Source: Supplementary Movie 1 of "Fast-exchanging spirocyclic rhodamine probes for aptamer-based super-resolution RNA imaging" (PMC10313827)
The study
The authors design small rhodamine dyes for labelling RNA. The RNA of interest carries copies of an RNA aptamer, RhoBAST, which binds the dye SpyRho reversibly. Free SpyRho is mostly in a colourless, non-fluorescent form; the bound dye is in a fluorescent form. They test the pair in several kinds of microscopy.

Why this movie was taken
It belongs to the single-molecule localization microscopy (SMLM) experiments, in which many short camera exposures are used to locate individual emitters. The text cites it with fixed Cos7 cells expressing an FMR1-GFP mRNA with 99 CGG repeats and 16 RhoBAST copies, in 1 nM SpyRho; the movie's own description does not name the cell, so this is likely but not certain. Single greyscale panel, presumably the SpyRho channel (561 nm excitation, widefield). SMLM frames were 30 ms exposures and camera pixels 109 nm; no clock or scale bar is printed, and it is not stated whether the movie plays raw frames at native pixel size.

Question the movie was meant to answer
How does the SpyRho signal from the tagged RNA behave over space and time during an SMLM recording?

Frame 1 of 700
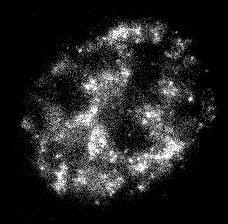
The RNA being imaged is probably an FMR1-GFP transcript with 99 CGG repeats, the premutation-type expansion linked to the neurodegenerative disease FXTAS. In other work, such repeats fold into GC-rich hairpins, sequester RNA-binding proteins and build up in nuclear foci. Sixteen RhoBAST aptamers per transcript act as docking sites. Free SpyRho rests mainly in its closed, dark form, and the aptamer stabilises the open, fluorescent one, so the signal reports occupied aptamers. Because binding is reversible, a bleached dye can leave and a fresh one from solution can replace it. If the cell is fixed, the RNA stays in place and changes over time should come mainly from dye binding, unbinding and photobleaching.

Here the tagged RNA occupies a compact, rounded territory with almost no signal outside, which fits a single nucleus better than a whole, spread Cos7 cell. The RNA is unevenly packed: irregular clusters lie along the rim and through the interior, joined by fainter signal, while several areas are nearly empty, possibly nucleoli. Most clusters are a continuous haze with few isolated points, so many aptamers probably hold emitting dye at once, too densely to locate singly. Out-of-focus widefield light adds to that haze. Turnover cannot be judged from one frame.

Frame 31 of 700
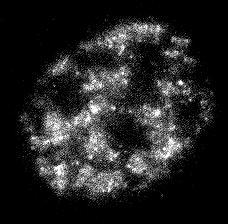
The tagged RNA keeps its overall layout while the emitting sites within it change, the pattern expected if SpyRho is exchanging on RNA that stays largely in place. The territory's outline, main clusters and empty areas persist. An isolated emitter near the right-hand rim dims and disappears by about frame 16, and another is lit nearby at frame 31, consistent with a dye leaving or bleaching and another binding elsewhere.

Whole patches also change: the compact cluster beside the central void becomes dimmer and more diffuse, while the one toward the left rim brightens from about frame 11, stays bright and later gains a band reaching the rim. Independent exchange among very many dyes should average out, so perhaps fewer emit at once than I suggested, or RNA is shifting, which would question fixation. Overall signal does not visibly fall, so dye replacement may be offsetting bleaching, unless display scaling hides a decline. If these are raw frames, this spans only 0.9 s.

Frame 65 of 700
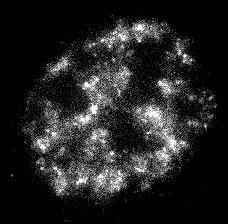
The tagged RNA keeps its scaffold while SpyRho occupancy is redistributed across it. The cluster toward the left rim, bright at the start, loses about 40% of its signal between about frames 42 and 63, leaving haze with scattered points, while the cluster right of the central void becomes brighter and more compact from about frame 48. These opposite trends argue against a uniform change in illumination or wholesale bleaching. A focus near the lower rim strengthens to about frames 54–59, then weakens without moving, as expected if dyes bind and leave fixed RNA.

The void and the bright focus on its upper-left edge stay in place. Just outside the territory, one spot remains in position for several sampled frames before fading, and others appear farther out; these could be cytoplasmic transcripts or dye bound nonspecifically. This stability weakens my earlier suggestion that RNA is shifting, though local movement inside clusters cannot be excluded. The patch-sized swings still suggest that relatively few dyes emit at once. SpyRho's reported affinity, near 30 nM [PMC11101630], agrees: at 1 nM only about 3% of aptamers, or one on every second transcript, would hold a dye.

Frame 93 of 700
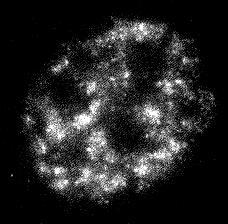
SpyRho is returning to RNA clusters that had dimmed, so the loss seen there earlier was not loss of RNA. The cluster toward the left rim, reduced by about 40% at frame 65, regains most of that in about the same place by frames 84–93. The cluster just left of the central void also broadens and strengthens gradually, by over a third by 93, and a band below the void, toward its right, emerges by about 85. Return to the same sites is what reversible binding predicts: bleached or departed dyes are probably replaced from solution, although recovery of dyes from a dark state could look alike.

Other sites lose emitters. A point near the right-hand rim, brightest around frame 70, is gone by frame 88, and neighbouring points fade into haze. One spot outside the territory stays lit and fixed throughout, either a long-bound dye or nonspecific sticking. The voids persist, arguing against a general focus shift or RNA movement.

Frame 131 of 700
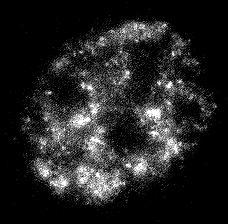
SpyRho occupancy keeps shifting between RNA clusters that stay in place. The cluster toward the left rim, refilled by frame 93, loses its bright core over the next dozen frames and is a diffuse haze by about frame 118. This is its second decline, so its dyes are probably leaving or bleaching faster than new ones bind. Meanwhile the RNA along the lower rim gains signal from about frame 112, as separate patches merge into one broad bright area. Opposite trends in neighbouring clusters again favour local dye turnover over a focus or illumination change, and the territory's summed signal does not fall over this stretch.

The foci flanking the central void remain bright throughout; they may hold more RNA, so that individual departures matter less. Above and left of the void, a hazy patch gives way to a few compact points by frames 125–131, as expected when fewer dyes emit at once. The long-lived spot outside the territory is gone by frame 106, so that emitter also left or bleached, but this does not distinguish a transcript from nonspecific sticking.

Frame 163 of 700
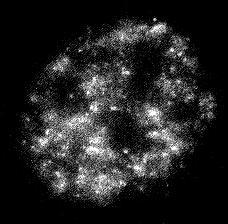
SpyRho keeps exchanging on RNA that holds its place, and now even the steadiest clusters turn over. The bright cluster just left of the central void keeps its compact core until about frame 136, then spreads into a band about 30% dimmer by 158, while the smaller focus on the void's upper-left edge holds. This weakens my suggestion that extra RNA protects the flanking clusters, although the one to the right stays bright. A patch about a micrometre across at the lower-left rim loses roughly 70% of its signal between about frames 139 and 153, whereas the RNA at the right-hand rim roughly doubles in brightness by 158. Because gains and losses occur in the same interval, local binding, unbinding and bleaching explain them better than a focus change, and dye supply or dark-state recovery continues.

Along the void's border, where RNA is sparse, emitters separate into points. Three line up about 0.8 µm apart on its upper border between about frames 141 and 157, perhaps separate transcripts at the surface of whatever fills the void. One at its lower edge stays lit in place from frame 147 to 163, probably a long-bound dye or quick rebinding on one transcript's 16 aptamers.

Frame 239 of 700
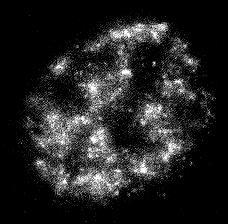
SpyRho continues to unload and reload sites on RNA that stays put, with no clear overall loss of signal. The focus on the central void's upper-left edge is compact at frame 201 but loses about a third of its signal to haze by 226. A small focus farther above the void does the reverse: it fades around 188, then returns to the same place by 226–239. The cluster toward the left rim, faint early on, gains about half by 199 and stays bright. Repeated recovery fits binding to persistent aptamers, although dark-state recovery remains possible.

Exchange is also uneven inside clusters. Left of the void, the brightest emission shifts from the cluster's lower part to its upper part by 201, probably through different aptamers being occupied rather than RNA moving, since its neighbours hold position. A smaller patch on the left rim itself loses its bright core after 188, and the right-rim RNA thins to faint points by 239, while the upper rim fills in.

The emitter at the void's lower edge lasts through 176 and is gone by 188. In the upper-right void, a point stays fixed from about 214 to 239, perhaps a rare transcript or nonspecifically bound dye.

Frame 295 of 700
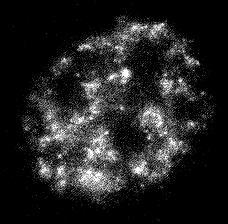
SpyRho keeps cycling on and off RNA that holds its place, and the clusters differ in how steadily they stay occupied. Right of the central void, one cluster changes its pattern more than its total: two compact foci at about frame 259 give way to a broader, rounder patch by 286, while its signal varies by only about a fifth. At 295 its rim outshines its middle; because the middle was lit at 286, this is more likely chance occupancy than RNA coating a round nuclear body.

The small focus above the void weakens around 250, recovers by about 260, dims again near 275, then brightens by about 40% at 295 beside a newly lit neighbour. Several dyes probably bound there almost together, or one bright emitter switched on. The focus below the void, toward its right, remains lit throughout, perhaps because more aptamers there keep some dye bound.

The point in the upper-right void lasts to about frame 270 and is gone by about 275, having been lit for about 1.8 s if frames are raw. RNA toward the lower-right rim peaks around 258–276, then dims, while the territory keeps its signal overall.

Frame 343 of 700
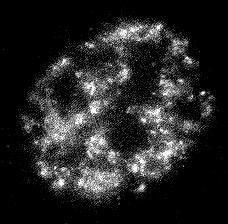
SpyRho continues to redistribute among RNA clusters that hold their positions. Right of the central void, the ring-like patch fills into a compact bright mass by frame 311, then spreads and dims through 335. That supports chance occupancy over RNA coating a round body. The sharp brightening above the void was also brief: it weakens by 303 and is gone by about 311, and its focus recovers more modestly from 327. The loss fits unbinding, bleaching or entry into a dark state.

The focus below the void weakens around 311 and refills by 335–343, so even this steady site turns over. RNA at the far right rim, previously thinned, regains distinct emitters from 319. The lower-rim RNA, in contrast, brightens by about 30% from 301 to 337 as an even haze in which no compact core stands out, as expected if many dyes, some out of focus, emit there together. Near the lower rim, an isolated emitter appears by 319 and is still lit in each sampled frame to 343, dimmest around 335; repeated binding to one transcript is possible, but so is nonspecific sticking. Simultaneous gains and losses still show no clear net depletion.

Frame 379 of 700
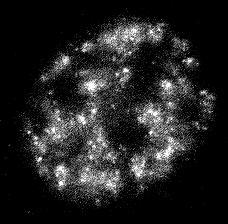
SpyRho keeps exchanging on RNA that holds its place, and an isolated site now shows emission returning to one spot. The emitter near the lower rim, lit through frame 343, fades by 355, is clear again at the same position at 367, then dims. Recurrence favours rebinding to one transcript's aptamers over a single nonspecific sticking event, although a stuck dye blinking through a dark state could do the same.

Left of the central void, the compact cluster disperses from about 355 into haze and scattered points. The focus on the void's upper-left edge peaks at 349 and is weak by 361, while its left-hand neighbour stays lit, so exchange is very local. Meanwhile, the RNA farther above and left of the void gains a bright core from 367, and a right-hand patch becomes compact by 373.

A point on the void's right edge stays fixed from about 355 to 379, and one at the lower-left rim lasts throughout: either long-bound dyes or rapid replacement. There is still no clear net depletion.

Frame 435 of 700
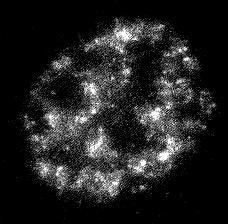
SpyRho is still cycling on RNA that holds its place, and the triangular cluster at the lower left of the central void shows a full turn of it. Its separate points, clear through frame 407, blur into a haze about a fifth dimmer by 416–419, and a compact bright core forms by 435. New dyes probably bound closely spaced aptamers there, though dark-state recovery would look similar; its unmoved neighbours argue against RNA gathering.

Persistence differs between sites. The point on the void's upper-left edge is brightest from about 396 to 416 and dimmest around 424 without being lost, which suits repeated rebinding among a transcript's 16 aptamers better than one long-lived dye. In contrast, the long-lasting points on the void's right edge and at the lower-left rim are gone by about 400–410, and a broader patch lights up near the latter from 426. Just beyond the lower rim, a faint site is distinct again from 416 to 435.

The voids persist without clear net depletion, so dye supply probably still balances bleaching.

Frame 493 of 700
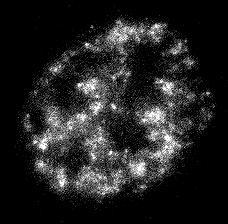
SpyRho keeps turning over on RNA that holds its place, with sites in neighbouring clusters gaining and losing dye independently. The triangular cluster at the central void's lower left loses its bright core by frame 445, refills by 464–474, then thins to haze and scattered points by 493. To the lower right of the void, a bright focus is gone by about 449, and that RNA lights up again only from about 483, more broadly. The RNA immediately right of the void stays occupied throughout, consistent with more available aptamers there, though its brightest parts shift.

A second point on the void's upper border, about 2 µm to the right of the one on its upper-left edge, is nearly lost around 455–459, then returns to the same position and is bright from about 471 to 493. This gap favours rebinding on one transcript over one continuously emitting dye, although dark-state blinking remains possible. On the void's right edge, a point is lit at about 455–470 at the same place as the one lost by frame 400, so that site probably bound dye a second time. Signal still shows no clear net depletion.

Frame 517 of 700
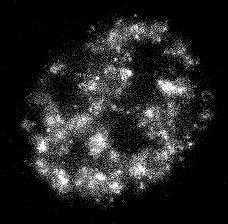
SpyRho is brightening some RNA clusters while their neighbours lose dye, and the sites themselves stay in place. The triangular cluster at the central void's lower left, thinned to haze at frame 493, brightens from 497 and is a compact mass again by 505–517. The dip and recovery cover only about a quarter of its signal, so its RNA was probably never lost and part of its dye load turned over. Across the void, the RNA to its right shrinks from a broad bright patch to a small focus by 513–517, losing about a fifth of its signal. That weakens my suggestion that extra aptamers keep this site steadily occupied. Farther up and right, another cluster brightens and spreads toward the rim by 517.

The point on the void's upper border stays lit through 513 apart from a one-frame dip at 505, then weakens. So short a gap suits dark-state blinking or several dyes at the site better than a fresh dye arriving. At the far right rim, an emitter is lit only from about 503 to 515, roughly 0.4 s if frames are raw. Another, just outside the upper rim, appears by 497 and stays fixed through 517; its isolation leaves nonspecific sticking possible.

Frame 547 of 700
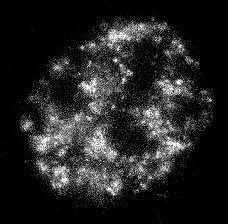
SpyRho is thinning sharply from one RNA cluster while it slowly returns to another, again without the RNA visibly moving. The cluster below the void, toward its right, breaks into separate points by 532–537 and by 543 has lost about a third of its signal, as expected when few bound dyes remain. Farther up and right, another cluster loses its bright core from about 527. Meanwhile, the triangular cluster spreads along the void's lower edge.

Right of the central void, the small focus left at frame 517 broadens into a patch, but its total rises only about 15% by 533. At 1 nM, any single aptamer probably waits far longer for a dye than this half second (if frames are raw), so a small gain from a large pool of mostly empty aptamers, or from a few emitters switching on, is enough to explain it.

The point on the void's upper border dims to little above its surroundings around 525–535, then returns by about 541 to the same place, again suiting rebinding or blinking. The emitter outside the upper rim is nearly gone by 527.

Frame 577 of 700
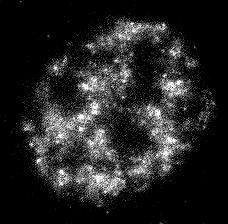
SpyRho is leaving some RNA clusters and loading others around the central void, while the void itself stays dark. Whichever neighbouring sites are occupied, emission stops at the same border, so the RNA is probably excluded from a fixed structure there, possibly a nucleolus. The triangular cluster at the void's lower left stays bright through frame 557, then thins by about a sixth to haze and scattered points by 577. Above it, foci on the void's upper-left edge strengthen by about 40% from 552 to 567; the next focus up becomes compact by 567, and a separate point appears below them from 572. Dyes probably bound closely spaced aptamers there, though dark-state recovery could contribute.

The RNA below the void, toward its right, had broken into sparse points and is more evenly lit by 572–577, but it stays well below its earlier brightness, so only a little dye has returned there. A patch on the left rim loses its bright core by 567–572, while the lower-rim RNA brightens by 577. Because these sites change independently, local turnover still explains them best, with no clear net depletion.

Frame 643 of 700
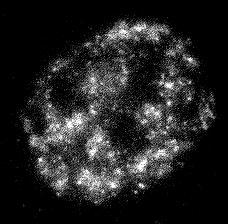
SpyRho is turning over in neighbouring RNA clusters on a scale of about a second, if frames are raw, while the RNA itself stays in place. The triangular cluster at the central void's lower left is dimmest at frame 599, recovers from about 610 and stays bright to 643, so its aptamers were again available for new dye, or its dark dyes recovered. Across the void, emission along the right border breaks up: the rounded upper patch falls to about three-quarters of its usual brightness near 613 and recovers by 637, the RNA beneath it thins, and a band below becomes brighter and continuous by 621. Farther up and right, another cluster loses about a quarter of its signal between 617 and 641.

Above and left of the void, occupied sites link into a chain at 588–610, which narrows by 621 and is mostly haze by 643. This is probably dyes leaving or bleaching from closely spaced transcripts, not a strand moving. Faint haze crosses the void at 621–632, probably from out-of-focus dyes, so its border is less sharp than I suggested. Just beyond the lower rim, two points about 0.9 µm apart brighten from about 631; one is at the site lit around frames 319–343, which has therefore gained dye again. Net depletion is still not evident.

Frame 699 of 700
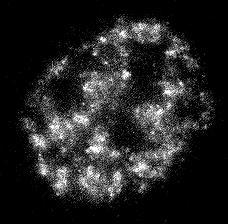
SpyRho is still being exchanged on stationary RNA as the recording ends, with the same outline and main voids as at the start. In the triangular cluster at the central void's lower left, emission concentrates in the lower part by frame 662, weakens at 671, then partly recovers, with that part bright again at 699. The cluster left of the void dims slightly through 671–680, refills as a continuous bar by 690, and keeps a more compact focus there at 699. New dyes probably occupy the same aptamers, though dark-state recovery remains possible.

Meanwhile, the lower-rim RNA falls to about a quarter below its usual brightness near 693, the least in the recording, and the RNA below the void, toward its right, dims modestly by 699. Of the two points beyond the lower rim, one fades by about 667 and the other by 679. The small focus well above the void, nearly lost around 651, brightens at 683 and again at 699, so it too regains dye.

Over about 21 s, if frames are raw, the territory's summed signal falls by only about 4%, which suggests that dye replacement nearly offsets bleaching. Many clusters remain too dense to resolve single emitters here.

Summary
SpyRho reports RNA by docking on it. Free dye is mostly dark, a RhoBAST aptamer favours its fluorescent form, and reversible binding lets fresh dye replace dye that leaves or bleaches. The tagged RNA, probably an FMR1-GFP transcript with 99 CGG repeats, occupies a rounded territory about 16–19 µm across, resembling one fixed nucleus. Its outline, main clusters and voids stay in place from frame 1 to 699, about 21 s if frames are raw. On this scaffold, emission keeps redistributing. Large clusters never go dark: the one toward the left rim loses about 40% of its signal between frames 42 and 63 (1.3–1.9 s), regains most by 93 (2.8 s) and dims again by 118 (3.5 s). Small sites change more: a patch about a micrometre across at the lower-left rim loses roughly 70% between frames 139 and 153 (0.4 s). Clusters more than about 3 µm apart change independently, which points to local binding, unbinding and bleaching rather than drift or changing illumination. The summed signal falls by only about 4%, so dye replacement probably nearly balances bleaching.

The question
The movie answers partly. In space, the SpyRho signal is confined to a stable, clustered territory, with few spots outside (frames 1, 131, 343, 517, 699). In time, it fluctuates at fixed sites. Patches about 1.4 µm wide typically range between two-thirds and 1.4 times their mean, and lose half of the memory of their brightness in about 15 frames (0.5 s if raw) and nearly all by 60 (1.8 s). Isolated emitters switch on and off within the recording (about frames 211–271 and 503–515, or 1.8 and 0.4 s). With an affinity near 30 nM [PMC11101630], only about 3% of aptamers would be occupied at 1 nM, so a large empty pool can accept new dye, and emission is sustained to the end as reversible labelling predicts. The movie does not prove exchange, because dark-state recovery also makes dyes return. It lacks a no-aptamer control and a verified timescale, and dense or out-of-focus emission prevents single-emitter counting in many clusters.

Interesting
First, the RNA avoids several regions throughout; the central void has less than a tenth of the signal of the clusters beside it. These could be nucleoli or compact chromatin; the exclusion is fairly certain, its cause is not. Co-staining for fibrillarin and DNA would test this, with repeat-free RhoBAST RNA showing whether the CGG repeats matter.

Second, a small focus above the central void brightens and dims repeatedly (bright near frames 230, 295, 520, 613 and 699, weak near 188, 450, 560 and 651). Its brightest point varies within about 0.7 µm, so it probably holds several sites. It could be a CGG-RNA focus or a transcription site, or simply dense RNA; confidence is low. Counting binding events there, with DNA FISH for the transgene and staining for a repeat-binding protein such as Sam68, could separate these.

Third, a site just beyond the lower rim lights up at the same place, within about 0.3 µm, at frames 1–11, 319–345, 367, 445–490 and 637–655, but is dark around 131–145. Repeated return suits an RNA with many aptamers, perhaps beyond the nuclear envelope and exported, though nonspecific binding remains possible; confidence is low to moderate. Lamin staining, FISH against the transcript and an aptamer-free control would test it.

